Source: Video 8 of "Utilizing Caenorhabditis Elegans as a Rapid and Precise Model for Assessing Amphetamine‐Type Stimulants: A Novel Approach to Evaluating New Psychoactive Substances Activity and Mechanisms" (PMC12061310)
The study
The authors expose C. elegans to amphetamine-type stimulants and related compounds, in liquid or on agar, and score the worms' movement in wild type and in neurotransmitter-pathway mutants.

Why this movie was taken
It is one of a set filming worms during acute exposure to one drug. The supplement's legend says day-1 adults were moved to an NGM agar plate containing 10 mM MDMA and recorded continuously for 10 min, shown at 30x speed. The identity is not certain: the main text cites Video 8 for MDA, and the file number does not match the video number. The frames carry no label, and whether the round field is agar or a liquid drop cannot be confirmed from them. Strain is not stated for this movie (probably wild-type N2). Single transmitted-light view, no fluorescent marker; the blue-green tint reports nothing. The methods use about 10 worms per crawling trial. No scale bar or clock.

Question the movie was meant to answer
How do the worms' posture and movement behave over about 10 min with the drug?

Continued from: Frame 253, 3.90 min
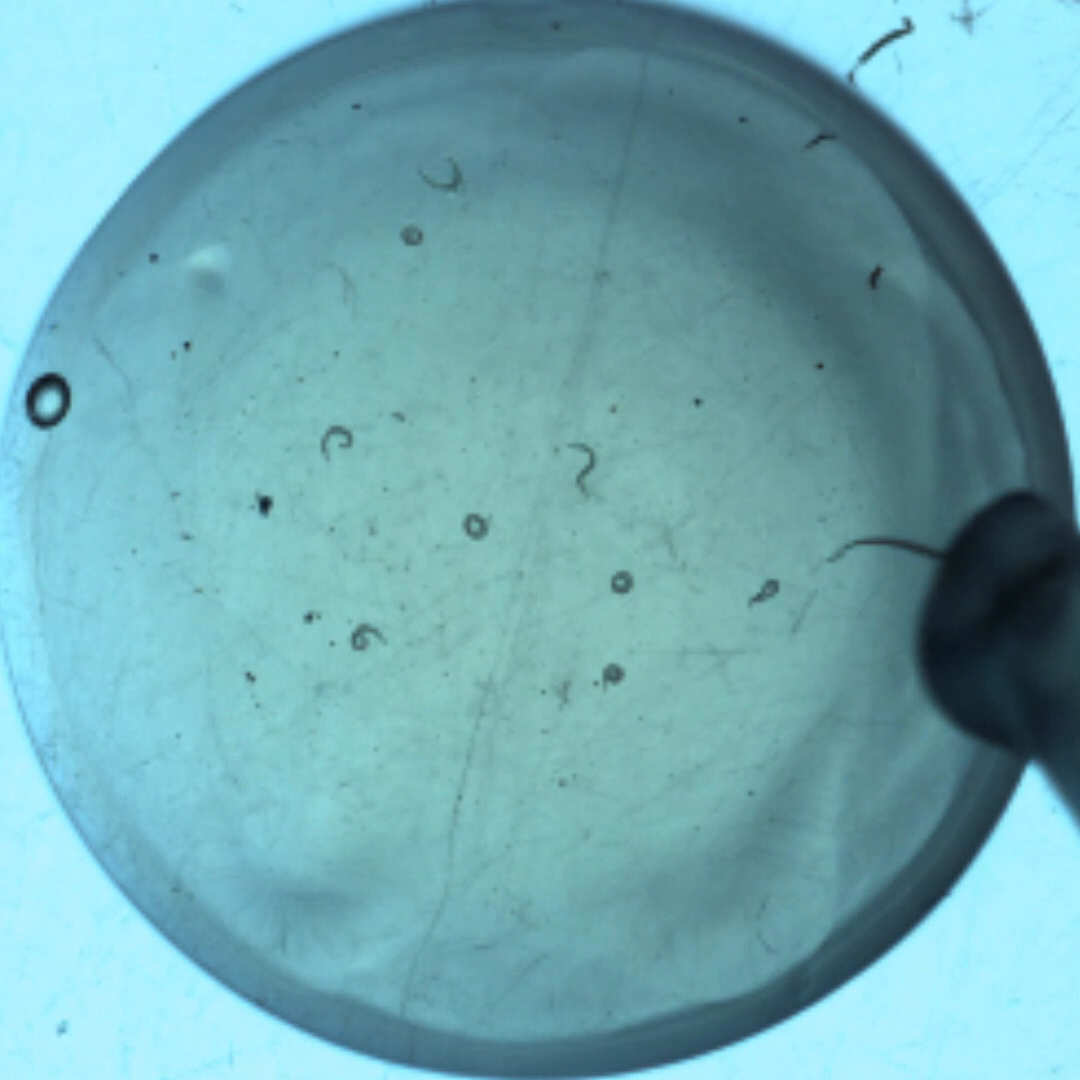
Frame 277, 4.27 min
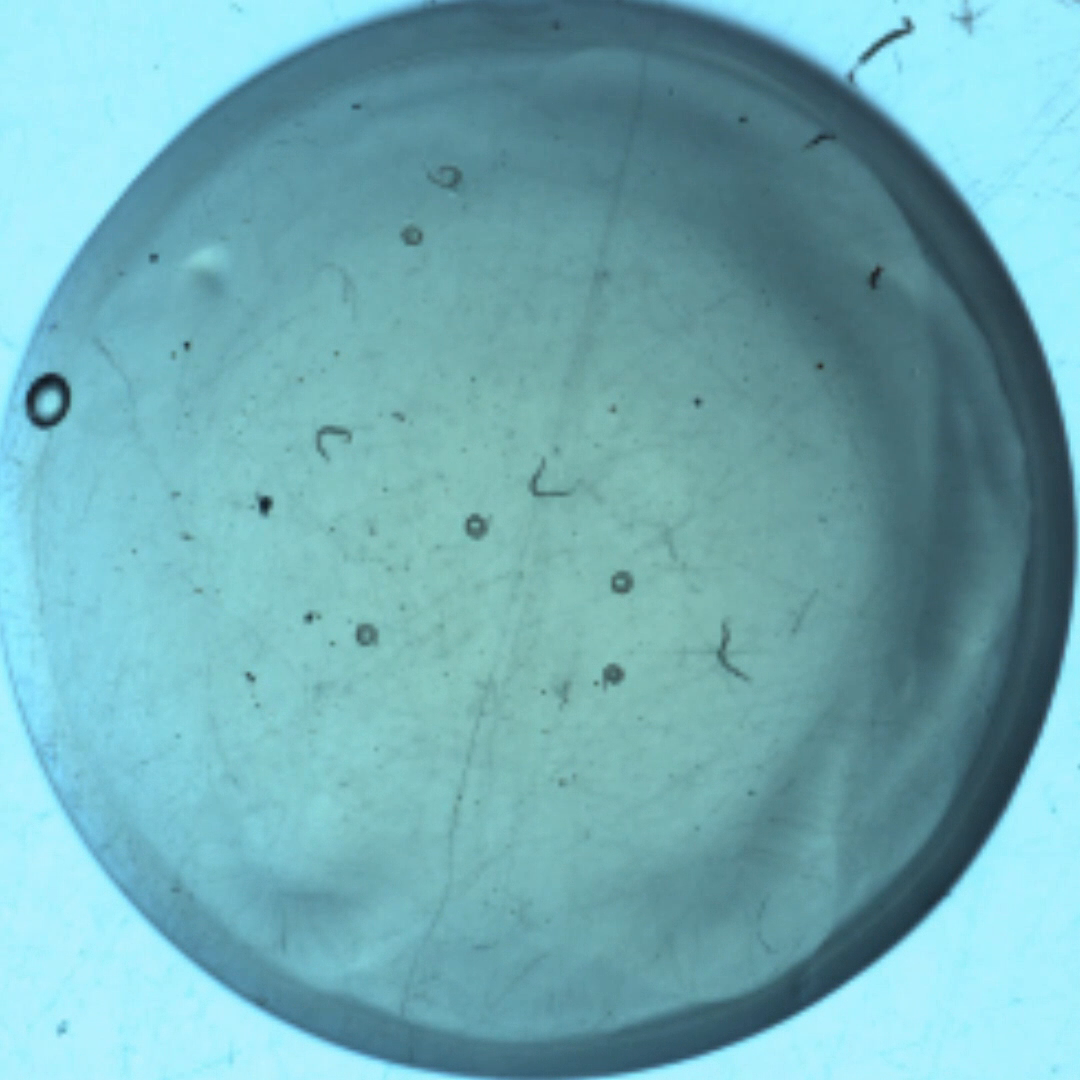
The ninth adult makes the clearest straight progress of any arrival. Its end loop straightens within about four seconds, and it then follows its front end along a curving path, passing through shallow S and angled shapes. Bends seem to pass along the body, so alternating dorsal and ventral muscle drive probably still propels it, though its path veers steadily to one side, through about half a turn. It covers less than a body length in about 18 seconds, well below the usual crawling speed of untreated worms, but it has already kept moving longer than most earlier arrivals.

Two worms that had uncurled now relapse. The fifth, an open arc, winds one end back into a loop from about 4.1 min, and the fourth draws in its arm to become a closed ring by about 4.2 min. No pick is in the field for most of this time, which supports a recurring, self-generated imbalance in tone. A lasting drug action could explain it, but medium effects remain uncontrolled.

The eighth loosens from a hook to a bracket. The second circles faster, about 1.5 turns in 22 seconds, with its loop still near half a body length wide. Four others stay ringed.

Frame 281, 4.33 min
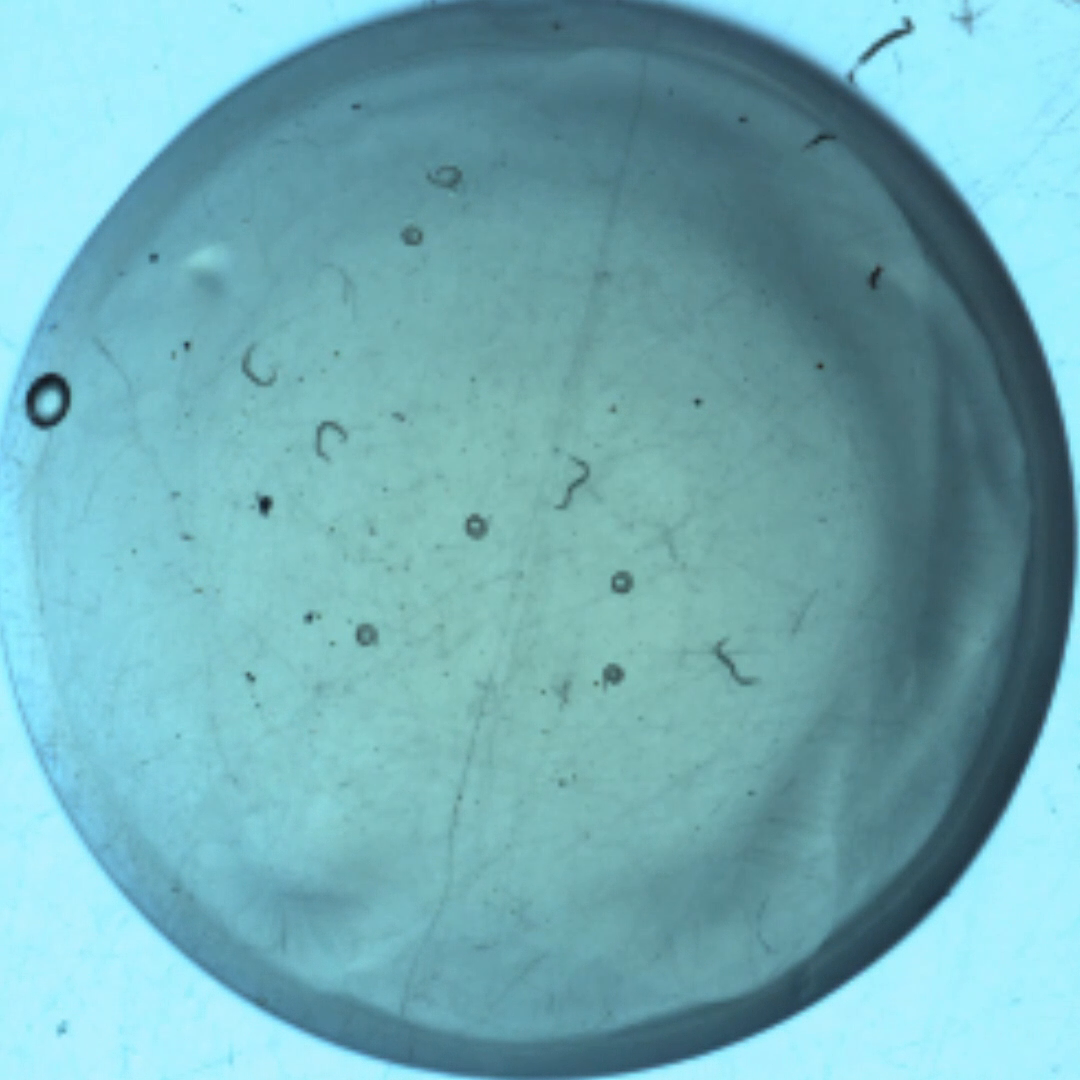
The tenth adult has just joined the group, bringing it to the roughly ten worms used per crawling trial. It lies as an open J beside the withdrawing hair and, over the next couple of seconds, bends slightly further into a C with almost no displacement. Its body-wall muscle may be starting the one-sided closure seen in earlier arrivals, but exposure lasting seconds cannot separate that from handling or settling.

The second and ninth worms are still mobile. The second passes from an L through a trough-like bend to an S as it completes nearly 0.4 of a turn, keeping its circling direction. The ninth goes from a V to a shallow S while gaining only a small part of a body length, too short a time to call it a stall. Muscle in both therefore remains excitable, and the second still converts its bends into movement, though round a circle.

The eighth rounds from a bracket to a C, again without travelling. The fifth keeps its end loop and the five ringed worms stay closed despite the pick's return, showing no visible escape response.

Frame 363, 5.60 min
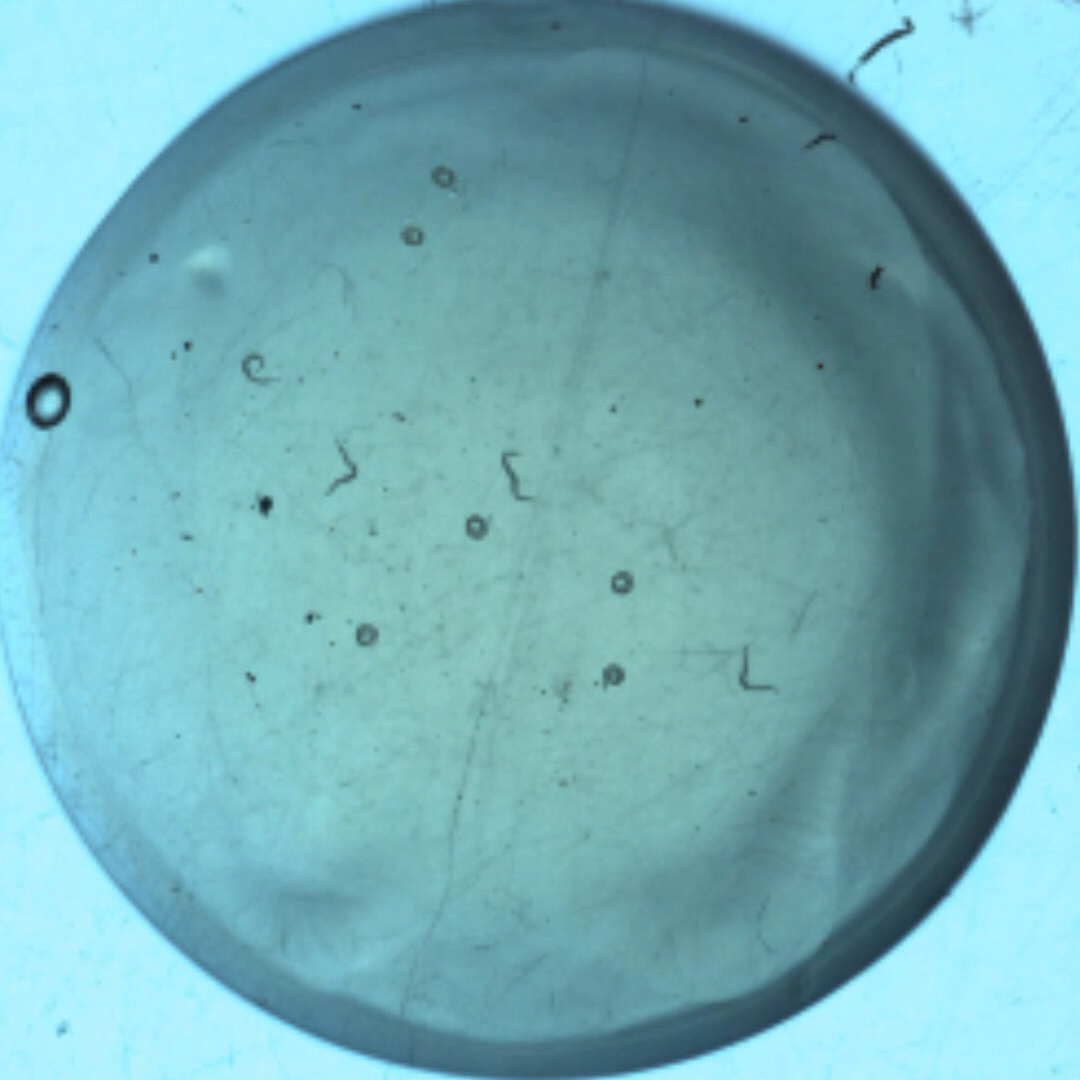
The group has split into six worms locked in rings, one winding up and three still turning, with no handling in this interval. The fifth worm's loop briefly opens to a bracket near 4.5 min, then closes to a ring by about 4.7, completing the relapse and supporting recurrent one-sided body-wall muscle tone. The fourth's ring loosens to an oval near 5.2 min and rounds up again about 12 seconds later, so its tone may waver without full release.

The tenth worm holds its C in place for about a minute, then curls one end inward. The eighth swings slowly through about 0.6 of a turn, alternately sharpening to a V and rounding to a C but keeping the same side concave, so its oppositely directed V is a change of heading rather than of side.

The second worm makes about 4.5 turns of its small circle, near 17 seconds each. The ninth completes almost one loop, roughly 0.6 body length across, broken by still spells of about 20 and 13 seconds. All three turn the same way as viewed, with the same side inward. They end near where they began because a one-sided bias bends the path round, not because bends fail to propel the second and ninth.

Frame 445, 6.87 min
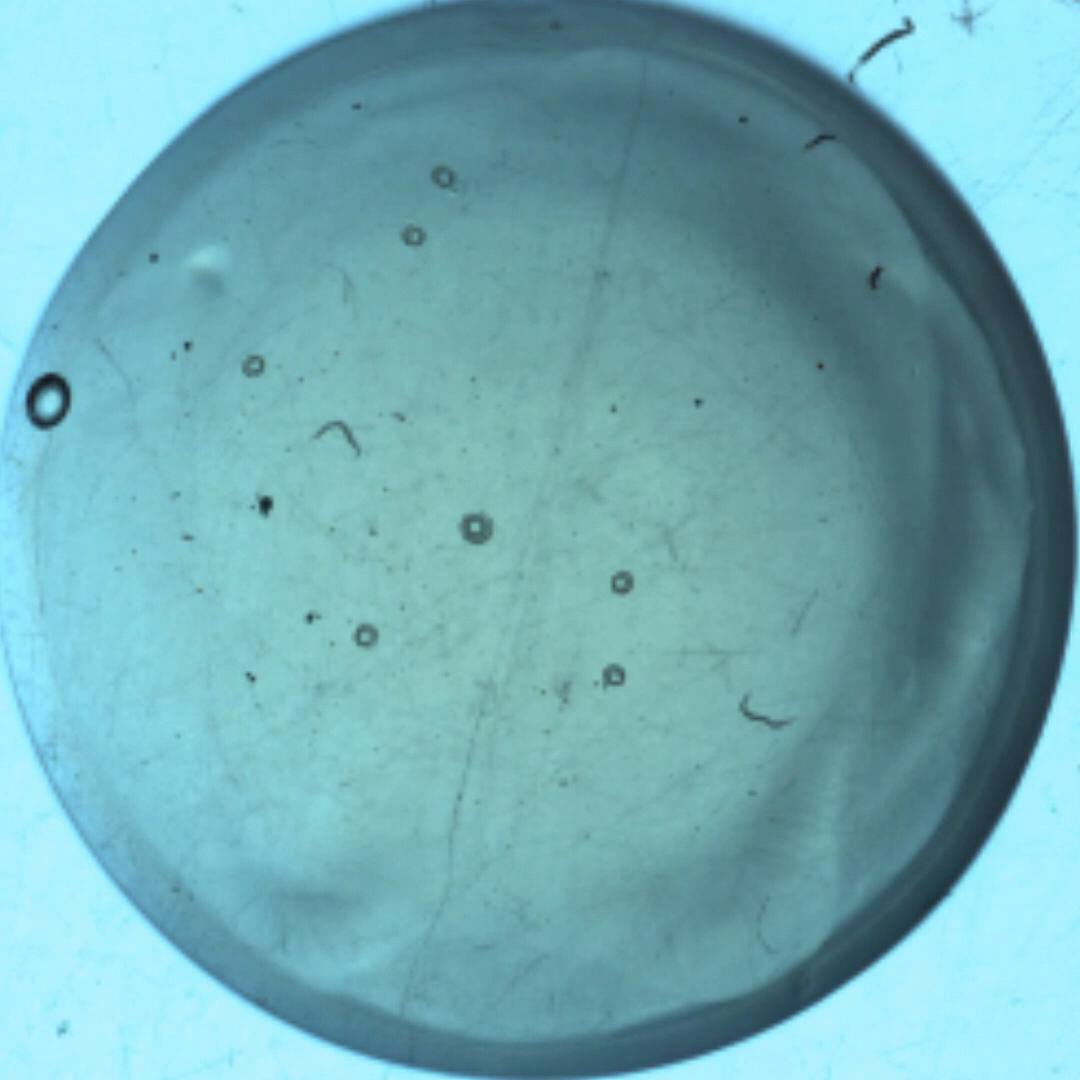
Coiling now dominates: seven worms hold rings, an eighth animal has wound around one of them, and only two remain free. The tenth worm, which had one end curled, closes into a ring by 5.82 min after holding a C for about a minute.

The second worm makes about two more circles while its path drifts toward the first worm's ring. It touches that ring at about 6.16 min, lies around it with one end projecting by 6.24, and by 6.46 has drawn the end in, leaving a thicker double ring. Contact probably captured it: a liquid film may pull touching bodies together, with its one-sided muscle tone completing the wrap. This keeps surface tension in play, and the ring's persistence alone cannot be credited to the drug.

The two free worms share the bias to one side. The eighth keeps the same side concave in every view while turning about a quarter circle. The ninth makes about two loops, each under a body length wide, alternating quick circling with still spells that include one of about 20 seconds near 6.5 min. Its L and shallow S shapes belong to these turns, so it still propels itself, but intermittently and round a curve.

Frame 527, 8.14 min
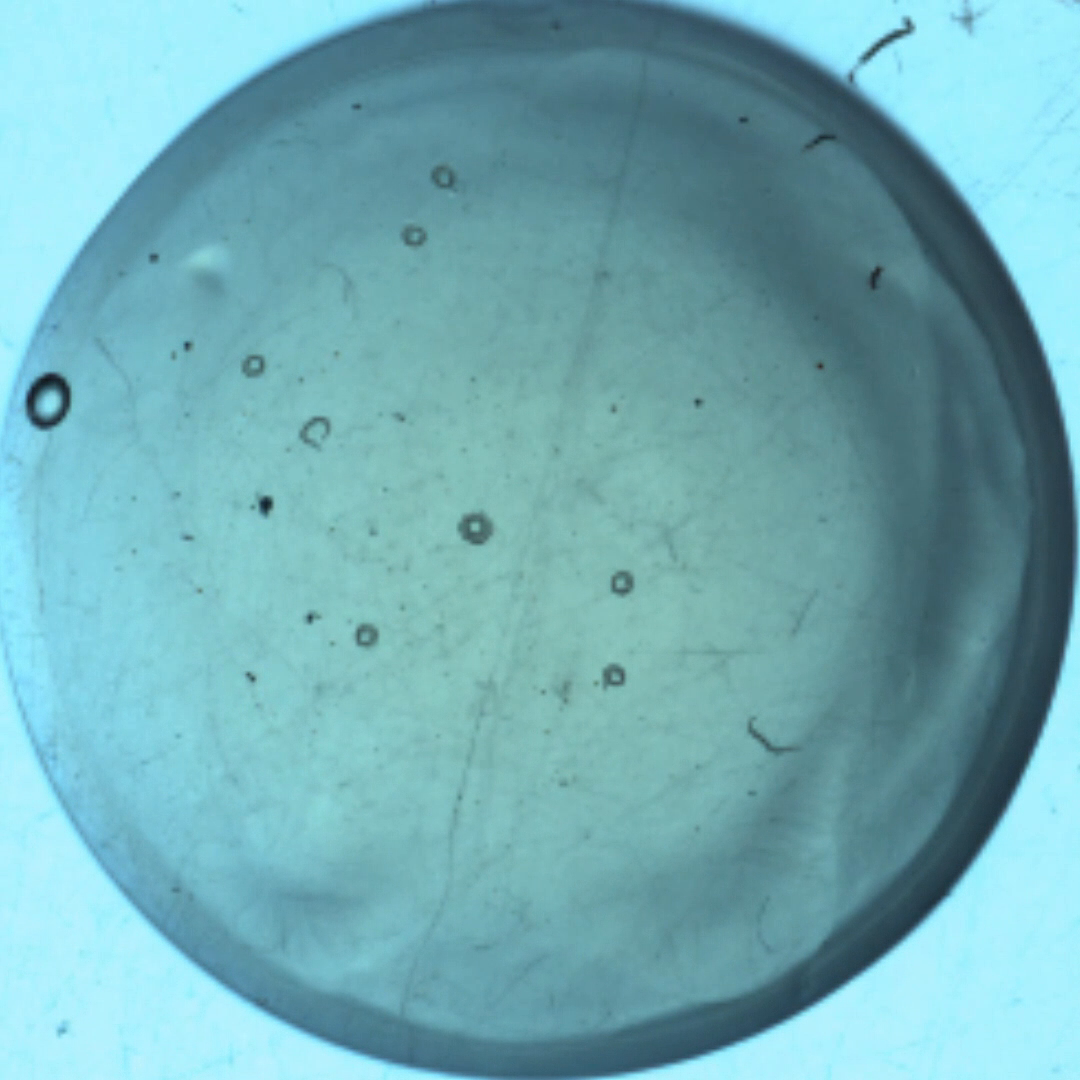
The two free worms have now separated into different motor states: the eighth is curling, while the ninth keeps looping in bursts. The eighth stays concave on the same side in every view, which supports a lasting one-sided bias. It narrows from a V to a U by 7.29 min, partly reopens around 7.72 min with one end hooked, then winds into a nearly closed C. Because it closes without touching another worm, contact capture is not needed here. Tone probably builds and lapses in the body-wall muscle on its inner side, a pattern passive settling explains poorly.

The ninth makes two loops in this interval, one near 7.1 and one near 7.75 min, each taking about 15 seconds and following the same direction as before. Between them it rests about 20 seconds as a shallow curve, and it is resting again now. The sharp bend facing the opposite way appears when it is on the far side of a loop, so it marks heading rather than a switch of side. Locomotion is thus intermittent and biased, not flexing on the spot.

The seven rings, including the double one, hold. Sustained tone or restraint by the medium could account for this persistence, and without a drug-free control they cannot be separated.

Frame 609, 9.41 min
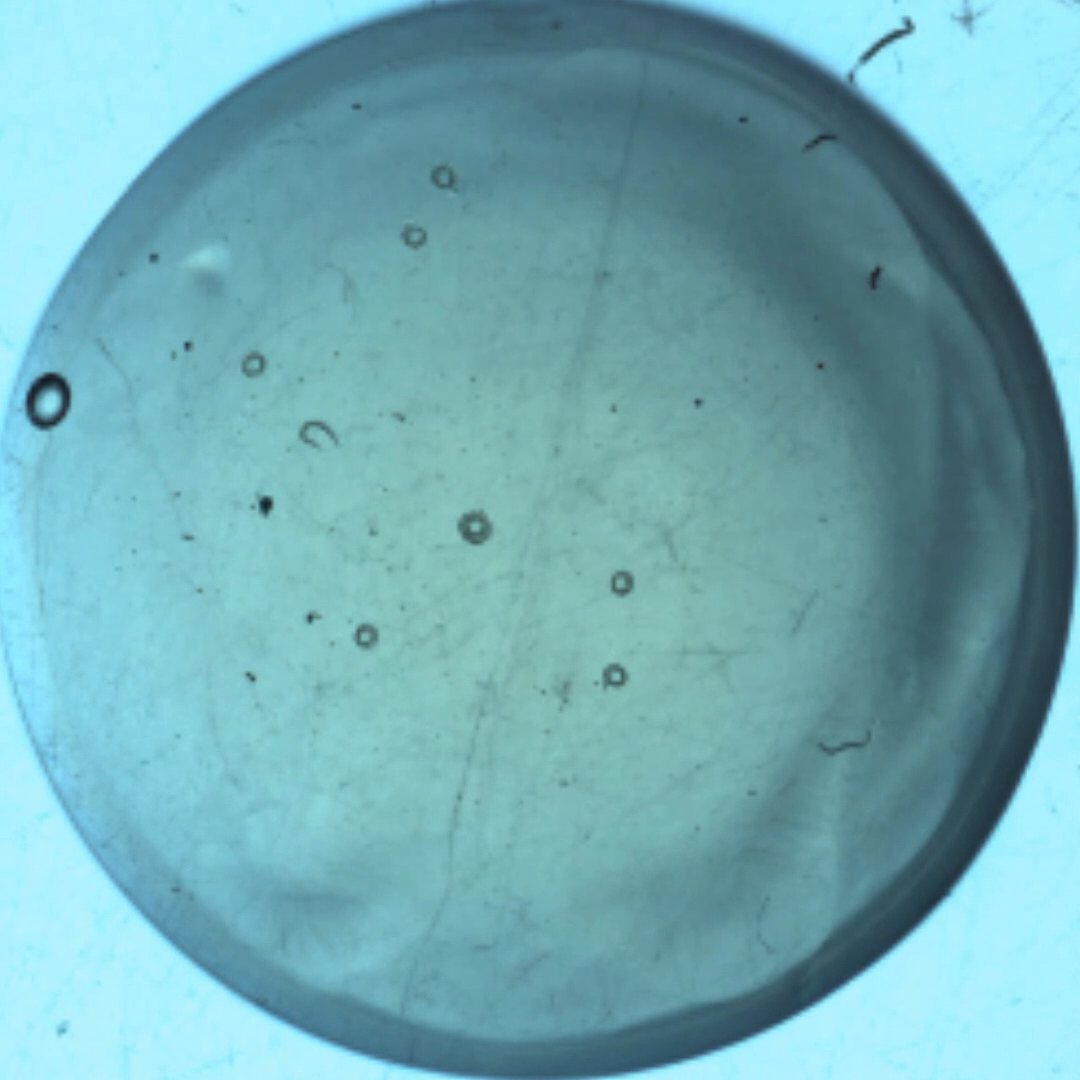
The ninth worm's loops now open out and carry it outward. It ends about a body length nearer the field's edge, after moving edgeward, looping back toward the centre by 8.78 min, resting about 20 seconds and then moving off again. It still turns the same way, about 1.2 turns in all, but several views show S or wavy shapes with opposing bends, so counter-bends are probably stronger than in its tighter loops and dorsal and ventral muscle alternate along the body well enough to propel it. Progress remains slow and indirect compared with the usual crawling of untreated worms.

The eighth worm has not completed the coil I expected. Its C opens to a bracket by 8.36 min, recloses by 8.56 and loosens again from 8.99 into an open arch, with the same side concave throughout. Inner-side tone probably rises and lapses without a true counter-bend developing.

The seven rings, holding eight worms, persist without visible release. Two free worms after so long show that exposure time alone does not enforce coiling; differing uptake, sensitivity or restraint by the medium could explain the divide.

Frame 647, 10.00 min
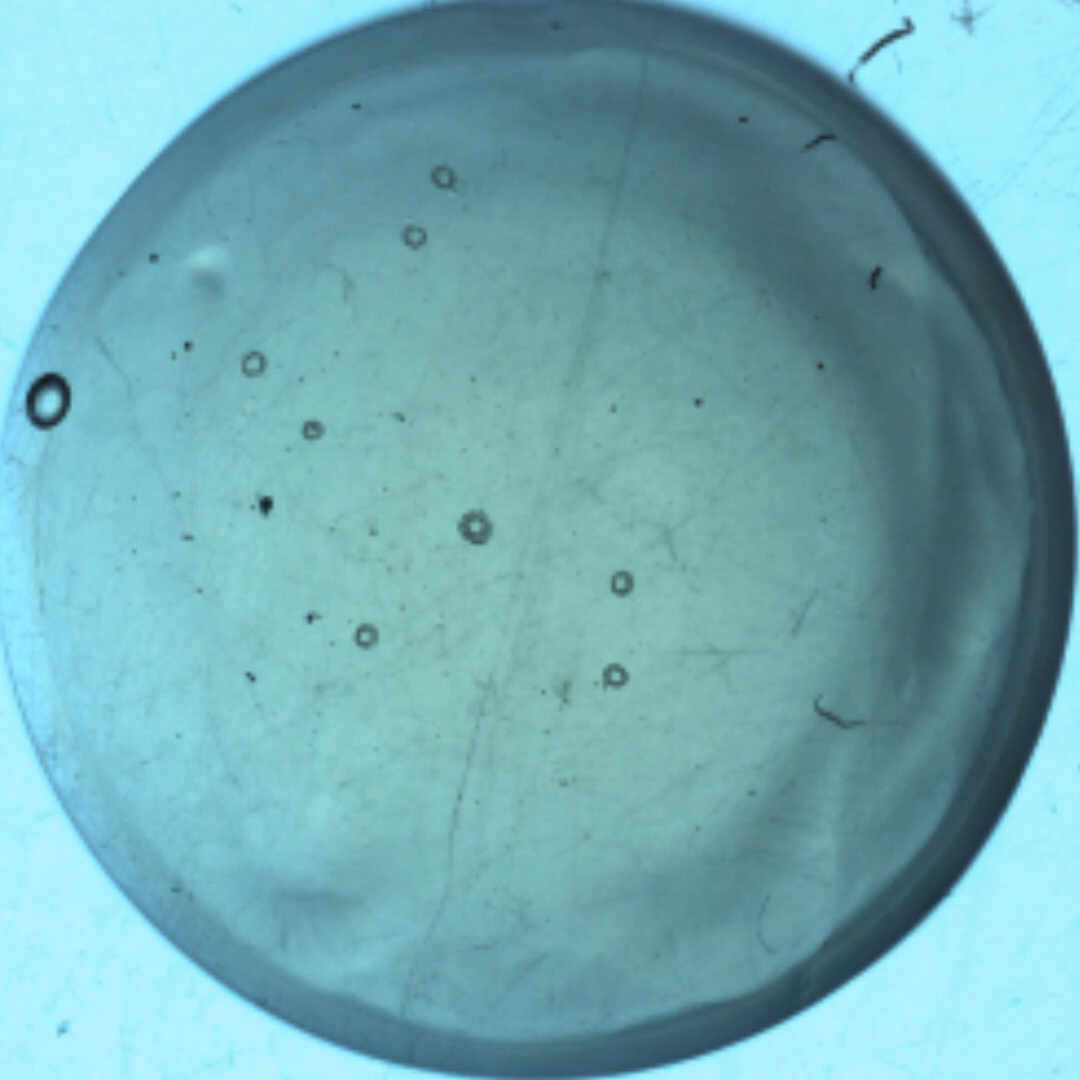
The eighth worm now completes the coil it had repeatedly approached, leaving eight rings that hold nine worms and only one free animal. Its arch narrows slightly until about 9.61 min, closes into a compact ring within the next six seconds, and then holds. The same side had stayed concave for minutes, so tone in its inner-side body-wall muscle probably fluctuated until the opposing drive failed. No pick or neighbour touches it, which disfavours handling or contact as the trigger.

The ninth makes one more large arc in its usual direction, about 0.8 of a turn and some two body lengths of path, and comes back to within half a body length of where it began. From 9.80 min it barely changes its shallow bend. This 12-second stillness matches the rests between its earlier loops, so it need not announce coiling and is too short to call immobility.

The movie thus ends with sustained coiling and one-sided, intermittent circling rather than limp paralysis. Drug-altered monoamine signalling is plausible, but without a drug-free control the medium's contribution stays open.

